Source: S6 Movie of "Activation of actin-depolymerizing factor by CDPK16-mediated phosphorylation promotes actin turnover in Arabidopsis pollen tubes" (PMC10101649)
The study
The authors ask whether the calcium-dependent protein kinase CDPK16 affects actin turnover in Arabidopsis pollen tubes, and whether it acts through ADF7, a pollen actin-depolymerizing factor. They combine mutants, live imaging of pollen tubes and tests with purified proteins.

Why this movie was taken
It is one of four matching in vitro conditions: actin alone, actin with CDPK16, actin with ADF7, and actin with both. This one is actin with 125 nM CDPK16 and no ADF7. There are no cells. Preassembled filaments of rabbit muscle actin (150 nM, 50% labelled with Oregon Green, shown as white on black) were held on the glass of a flow chamber by inactivated (NEM-treated) myosin; unbound filaments were washed away before the test protein was added. Single panel, total internal reflection fluorescence (TIRF) microscopy, one image every 3 s; the printed clock runs from 0 to 297 s. Scale bar 10 µm.

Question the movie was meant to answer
What happens to individual actin filaments over about 5 min when CDPK16 is present without ADF7?

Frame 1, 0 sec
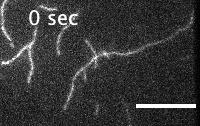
The system is purified actin without a cell: two-stranded polymers of rabbit muscle actin, held to the glass by NEM-inactivated myosin, which should grip them without walking. Because unbound filaments were washed away, free monomer is probably scarce, so filaments may lose subunits from their ends. In other work, with no free monomer, aged ADP-actin sheds about six subunits per second at the barbed end (PMC3181223) and only 0.1–0.2 at the pointed end (PMC6876572), nearly 5 µm over five minutes, whereas about 0.1 µM monomer holds length constant. Breaking in mid-filament is normally rare; ADF/cofilins speed it up by binding the filament sides and changing the helical twist, so strain builds at the edges of decorated stretches. CDPK16 is a calcium-dependent kinase, and this condition asks whether it cuts or shortens actin itself, with no ADF7 to act through.

At time zero the filaments are mostly long and continuous. The longest runs roughly 30 µm, and its gentle bends suit a semiflexible polymer tethered at several points. It already carries a bright node with a small side stub about 2 µm from where a shorter filament crosses it, probably a short filament lying on it. With no branching factor listed, the forks are probably overlaps, not true branches. One filament at the upper left has a dim gap near its lower end, possibly an existing break or a loosely tethered stretch. Any new gaps must be weighed against light-induced breakage and bleaching of Oregon Green.

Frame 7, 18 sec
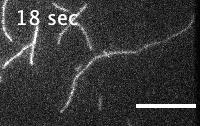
The filaments are mainly shifting lengthwise on their tethers, with no clear cutting in the first 18 s. The longest stays continuous and only straightens. The lower arm of the left fork draws back about 3 µm, mostly within 6–9 s. That is over 1,000 subunits, far too fast for ordinary end loss, and the stretch above the junction brightens as if this filament slid over its neighbour. Another filament's lower tip retreats while its other end emerges beyond the clock, again suggesting whole-filament sliding. The filament that crossed the longest one has pulled clear of it, confirming that junction was an overlap.

Loose tethers, thermal motion or some residual myosin activity could explain the sliding; it does not require CDPK16. Short pieces below the long filament come and go, probably weakly held ones wobbling in and out of the illuminated layer. The upper-left filament now ends near its earlier gap, so its tip may have detached or lifted away.

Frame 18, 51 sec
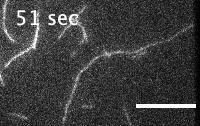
The filaments are still mostly sliding along their own paths, and none is clearly cut. The fork's lower arm retreats another 3 µm by about 36–45 s, leaving only a small stub at the bend, again far too fast for ordinary subunit loss. The longest filament stays unbroken: its lower tip advances nearly 2 µm while its far end straightens and appears to draw in by a similar amount. That favours sliding over growth, although the far end lies near the field edge. The filaments move in different directions, which argues against bulk flow; residual active myosin or loose-tether diffusion remains possible.

At the crossed pair, a piece about 3 µm long moves off by 21–24 s, but this is no break: the same short filament already lay free nearby at 0–9 s and only came against the crossing at about 12–18 s. It drifts, swings onto the upper arm at 39–45 s, and lies along the right member by 48–51 s.

The left member of the pair may be shortening. With both ends visible on either side of the clock, it measures about 8 µm at 30–36 s and a little over 7 µm at 51 s. Other short fragments rotate freely, consistent with weak tethering.

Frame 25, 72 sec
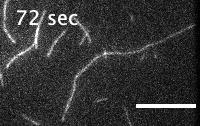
The actin filaments are still sliding and changing partners on the myosin-coated glass, with no clear cut in a long filament. At the left fork the retreated arm is lost in a smooth curve by 54 s, then re-emerges at 66 s as a stub about 1 µm long. With little free monomer, sliding back explains this better than regrowth. The reversal favours loosely tethered, diffusive motion over steady myosin-driven gliding.

The crossed pair comes apart, and its left member is losing length. Between 51 and 60 s its upper end draws back by more than 1 µm while its lower tip stays within about 1 µm; after 63 s the whole filament slides away from the junction. By 72 s both ends are clear of the clock and it is about 5 µm long, down from roughly 7 µm. Plain end loss from ADP-actin would be several times slower, so small tip pieces may be breaking off, or an end may be lifting out of the illuminated layer. A short separate filament slips down across the right member, turning from an upper prong into a lower one.

The longest filament shifts its bend by about 1 µm but stays continuous with nearly fixed ends. So far, no filament in the presence of CDPK16 has clearly been cut in two.

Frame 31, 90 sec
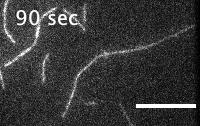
The filaments keep sliding, now clearest in the left member of the former crossed pair. With both ends visible, it slides away lengthwise by a little over 4 µm in 18 s, nearly its own length. Its trailing end follows almost the route of its leading end, as in a polymer guided by shifting tethers, so most of the displacement is not subunit loss. It is still shortening, though, from about 5 to 4.5 µm, or 0.03–0.04 µm/s. Apart from a brief pause or small reversal near 84 s, it keeps its earlier direction. That makes residual myosin activity more plausible for this filament, though thermal sliding remains possible.

The fork's stub lengthens to about 2 µm by 75 s, then withdraws into the bend by 87 s as the upper end emerges beyond the clock: back-and-forth sliding again. At the right member, the short piece moves back from lower to upper prong by 81 s and is nearly free by 90 s, supporting an overlap. The longest filament remains unbroken, so CDPK16 alone still shows no clear severing.

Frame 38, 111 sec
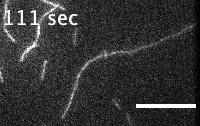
The left member of the former crossed pair goes on shortening steadily while it shifts back and forth, from about 4.5 µm at 90 s to about 3 µm at 111 s with both ends visible. Its brightness per unit length hardly changes, so fading does not explain this. The loss, about 0.06 µm/s or 20 subunits per second, is spread over the interval rather than a single snap. It is several times the rate for ADP-actin barbed ends in other work (PMC3181223). Repeated loss of small tip pieces, an end gradually lifting out of the illuminated layer, or unusually fast end loss are all possible; no fragment is seen leaving.

At the left fork, the remaining arm stays put until about 102 s, then draws back roughly 3 µm by 111 s. The stretch near the bend brightens and kinks, suggesting overlap or buckling rather than disassembly. The right member and its short partner separate in opposite directions, so bulk flow does not carry them.

Below, two aligned pieces resemble a cut filament, but the upper one drifted in from beside the longest filament between 99 and 108 s, so they were separate beforehand. The longest filament only rounds its bend and stays continuous: no clear severing with CDPK16 alone.

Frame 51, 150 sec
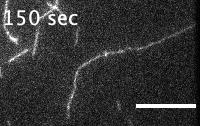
The lower arm of the left fork has come apart, but probably because two overlapping filaments let go of each other. By 114–117 s a straight, roughly 4 µm filament pivots into view across the bend, one end projecting past it, so the bright kink was at least partly overlap. It settles along the arm, then lies free at 150 s at a similar length while the curved filament straightens. A break at the stressed bend cannot be excluded, since the overlap would hide it.

The shortening filament continues to shrink, from about 3 µm at 111 s to about 2.5 µm at 120 s. It probably moves up to the bend by 123 s, where a piece of roughly 2 µm shows beside the fork, and crosses it. By 147 s it reaches the tip of the neighbouring arc, when it looks under 2 µm long. Overlap makes these later lengths uncertain, but the straight filament beside it keeps its length, so the shrinkage is not shared by every filament.

Below, the upper of the two aligned pieces swings independently, as a separate filament would. The longest filament sharpens its bend but stays essentially continuous: still no clear severing with CDPK16 alone.

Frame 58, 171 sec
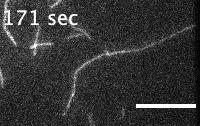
The actin filaments keep sliding whole, and one crossing event measures it well. The straight filament freed from the left fork touches its neighbour by 153 s and stays there until about 165 s, bending it slightly at the contact. It then pushes through, and most of it lies beyond the neighbour by 171 s. It remains about 3.6 µm long throughout, and the neighbour also survives, so neither contact nor sliding cuts them. The wait followed by a quick passage suggests a tether or steric hold giving way, though residual myosin activity could also drive it.

The longest filament opens a gap of about 1 µm at 153–156 s, which looks closed again by 159–162 s. The two sides are offset sideways by about half a micrometre, and one curls away like a free end. That could be a cut whose halves are kept together by tethers, two overlapping filaments that briefly slid apart, or a loose stretch lifting out of the illuminated layer. The closure does not settle it: in the matching ADF7 movie a gap marked as severing also closed for a few seconds before the halves parted. This is the strongest candidate for a break so far.

The other crossed pair parts after 165 s; one member probably slides behind the clock and emerges across the short filament beyond. CDPK16 alone still shows no lasting cut.

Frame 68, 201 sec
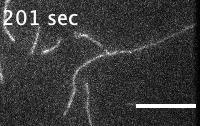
The actin filaments keep sliding whole, and the clearest case enters from the field edge below. This filament exposes about 5 µm more of itself, most of it after 186 s, when its tip advances roughly 0.25 µm/s. Growth at that rate would need about 90 subunits per second, hence micromolar free monomer, far above what 150 nM actin could supply. The fairly steady direction of this late phase fits residual myosin activity, though its other end is out of view.

The short filament that had pushed through its neighbour first slides partly back across it at 180 s, then clears it by 186 s. By 192 s it lies against the arc to the right, and by 201 s it is free again and curved. It stays near 3.6–3.8 µm, and the neighbour it crossed stays intact.

The arc's tip reaches the longest filament at 177–180 s, bends, withdraws, then touches it again by 201 s. The longest filament remains continuous with nearly fixed ends: still no clear severing with CDPK16 alone.

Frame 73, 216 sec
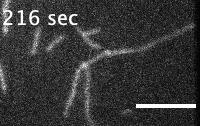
The filament entering from below keeps gliding until it meets the longest one. Its tip advances about 3 µm by 213 s, at roughly the earlier 0.25 µm/s. This sustained, directed motion strengthens the case for some residual myosin activity. By 216 s the two touch at the longest filament's bend, which has shifted toward the contact and sharpened; the bright spot there suggests overlap. The longest filament remains continuous, though defocus at 216 s broadens every filament and could hide a small gap.

The arc slides away from the longest filament by 207 s and returns by 216 s, roughly 5–6 µm long before and after. The small stub left at their contact point is not a broken-off arc tip: it has sat on the longest filament since 0 s, long before the arc arrived, and is probably a short filament lying there. The arc's side prong is probably a separate filament, since their junction shifts along the arc.

The free short filament arches strongly at 207 s, then straightens by 210 s, still about 3.6–3.8 µm long. Even such bending does not cut it: still no clear severing with CDPK16 alone.

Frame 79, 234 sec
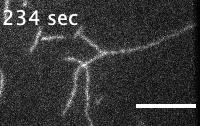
The filament gliding up from the field edge now crosses the longest one. Its tip stalls at the bend until about 222 s, emerges beyond it by 225 s, and projects about 3.4 µm by 234 s, close to its earlier 0.25 µm/s. This pause and steady passage supports residual myosin activity pushing it over or under the obstacle. The longest filament stays continuous with nearly fixed ends, so the new arm is most simply the glider's front rather than a cut or a branch.

The arc's side prong slides or swings to the arc's other side by 222 s and lines up with the free short filament, the two together spanning nearly 6 µm. They kink and part by 231 s. Seen alone, that parting would resemble severing, but these were separate filaments beforehand, and the short one is still roughly 3.5 µm. The prong also detaches briefly from the arc, supporting its identity as a separate filament. CDPK16 alone still shows no clear severing.

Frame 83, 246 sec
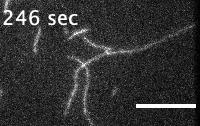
The short filament has slid lengthwise across the arc's tip, another whole-polymer move without cutting. It leaves its left neighbour and travels about 4 µm, mostly by 240 s at roughly 0.6 µm/s, then slows. It is about 3.7 µm long on arrival, so end-to-end annealing with the side prong is unlikely. The prong can no longer be told apart by 246 s; the short filament looks brighter there, so the prong probably lies alongside it, though it may have lifted away.

The arc shifts toward the longest filament and frees its outer tip by 246 s, with about 5 µm visible and its other end overlapping the longest filament.

The glider has stopped advancing: its front peaks near 3.6 µm past the crossing at 237 s, then draws back to about 3 µm while its rear stretch bows slightly. Residual myosin activity must therefore be intermittent or blocked, or the glider is partly diffusing. The longest filament stays continuous: still no clear severing with CDPK16 alone.

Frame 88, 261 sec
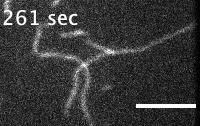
The glider has resumed, so its halt was only a pause. Its front extends from about 3 to 5.6 µm past the longest filament by 258 s, again near 0.2 µm/s, while its rear stretch kinks between tethers. That fits intermittent residual myosin activity pushing against local holds.

By 261 s a further 2.5–3 µm of actin bridges to the short left filament. A sudden forward slip of the glider could explain it, but its rear kink is still largely present, so release of that slack is unlikely to be the source; another filament settling into the gap is equally possible. Regrowth at about 1 µm/s is implausible here, and the sharp corner is probably a contact between two filaments. Defocus at 261 s hides any seam.

The arc's inner end swings off the longest filament at 249 s, exposing both ends of a roughly 5 µm filament, then settles back by 255 s. The stub at the contact stays behind, as it would if it belonged to the longest filament, where it has been from the start. The free short filament slides about 1 µm without clear shortening, and the longest stays continuous: still no clear severing with CDPK16 alone.

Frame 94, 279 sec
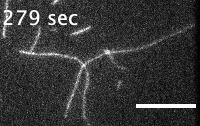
The glider keeps moving as an intact polymer. Its front meets the left filament, shows a narrow gap there at 264 s, then passes it and projects about 2 µm beyond by 279 s. This confirms that the earlier sharp corner was a contact between two filaments. The front gains nearly 3 µm at about 0.2 µm/s with no obvious seam, which favours a forward slip at 261 s, although an aligned second filament remains possible.

The arc passes across the longest filament. By 264 s its inner end projects beyond the crossing; it hesitates and partly slides back, then its outer arm disappears by 279 s as a roughly 4.6 µm arm appears on the other side. Last seen at about 5 µm, it has transferred largely whole, probably after a tether gave way.

A fragment about 1 µm long shuttles beside the left filament without visibly shortening it. The free short filament seems to lengthen at 276 s, then measures 3.5 µm beside a faint piece: probably a parted overlap, though a small break is possible. The longest filament stays continuous: still no clear severing with CDPK16 alone.

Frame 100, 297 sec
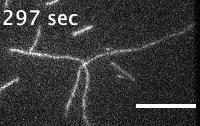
The actin filaments end the sequence sliding and swapping contacts, still largely whole. The arc comes free of the longest filament, touches it again at 285–288 s and is clear by 291 s. Both ends are visible and it is about 4.8 µm long, confirming that it crossed nearly intact. Once it is released, the longest filament relaxes into a smooth curve and looks continuous after five minutes. The faint stub at the contact remains, as it has since 0 s, so it is not debris from the arc. The V at the arc's tip is probably the nearby short fragment lying against it.

The glider gains about 1.6 µm by 285 s, then largely stalls. A filament slides or swings in at the left edge as the upper-left one withdraws behind the clock, and the free short filament stays near 3.5 µm.

Over the whole sequence, no filament in the presence of CDPK16 alone was cut into fragments that clearly stayed apart, and most kept their length. Two observations stay open: the filament that shortened progressively between about 30 and 144 s, and the longest filament's gap at 153–156 s. Ruling out a weak effect needs replicate fields beside the actin-alone control, and this movie cannot test whether CDPK16 acts through ADF7.

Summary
Purified actin filaments, held to glass by NEM-treated myosin, mostly slide as whole polymers while CDPK16 is present. Even with no free monomer, ADP-actin loses only about six subunits per second at the barbed end (PMC3181223), or 0.016 µm/s, so faster apparent retreats, such as the left fork's lower arm by 18 s and again by 45 s, are better explained by sliding or lifting off the surface. One filament is an exception: it slides but also shortens, from about 8 µm at 30–36 s to 5 µm at 72 s, 3 µm at 111 s and probably under 2 µm by 144 s. The left fork comes apart between 111 and 150 s, probably because overlapping filaments separate. A short filament pushes through its neighbour by 171 s, and both survive; it is still near 3.6 µm at 297 s. From about 186 s, a filament glides steadily in from the field edge, crosses the longest one by 225 s, pauses near 246 s, then resumes. An arc crosses the longest filament by 279 s, largely intact at about 4.8 µm. The longest filament, roughly 30 µm, opens a gap at 153–156 s but looks continuous at 297 s.

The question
With CDPK16 and no ADF7, individual filaments slide, bend and cross, and none is cut into pieces that clearly stay apart over five minutes. The short filament's stable length from 150 to 297 s argues against general rapid disassembly. The matching actin-alone movie also shows intact long filaments and a stable short one, with much less movement, though some sliding occurs there too; in the ADF7 movie, by contrast, the long filament ends in separated parts. The movie answers partly. The longest filament's gap has offset ends, and closure does not exclude a cut, because a gap marked as severing with ADF7 also closed briefly before parting. A tip lost at the upper left by 3 s and the one shortening filament are also unresolved. The sample is one small field per condition. The movie does not show whether the kinase was active, and cannot test its action through ADF7.

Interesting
1. The entering filament advances at about 0.2–0.25 µm/s, with pauses, and filaments move far more here than with actin alone. Some myosin may still be active or the tethers sparser, which would confuse length measurements. I am moderately confident. Repeating with ATP removed or freshly inactivated myosin, using polarity-marked filaments, would separate driven gliding from diffusion.

2. Crossing filaments hesitate, bend their partner, then pass suddenly, without clear breakage (153–171 s; 213–225 s). Contacts or nearby tethers may store elastic strain and release it. The pauses are clear, but their cause is uncertain. Varying myosin density and comparing dwell times would test this; adding ADF7 would show whether strained bends then break preferentially.

3. One filament shrinks steadily, at about 0.06 µm/s or 20 subunits per second from 72 to 120 s, while a neighbour of similar length stays stable. The shortening is clear; its cause is not. Unusually fast end loss, repeated loss of small tip pieces or an end lifting off the glass could each explain it. Many end-loss traces with and without CDPK16, using polarity-marked filaments, would show whether it is more common with the kinase, and varying light dose would test for photodamage.

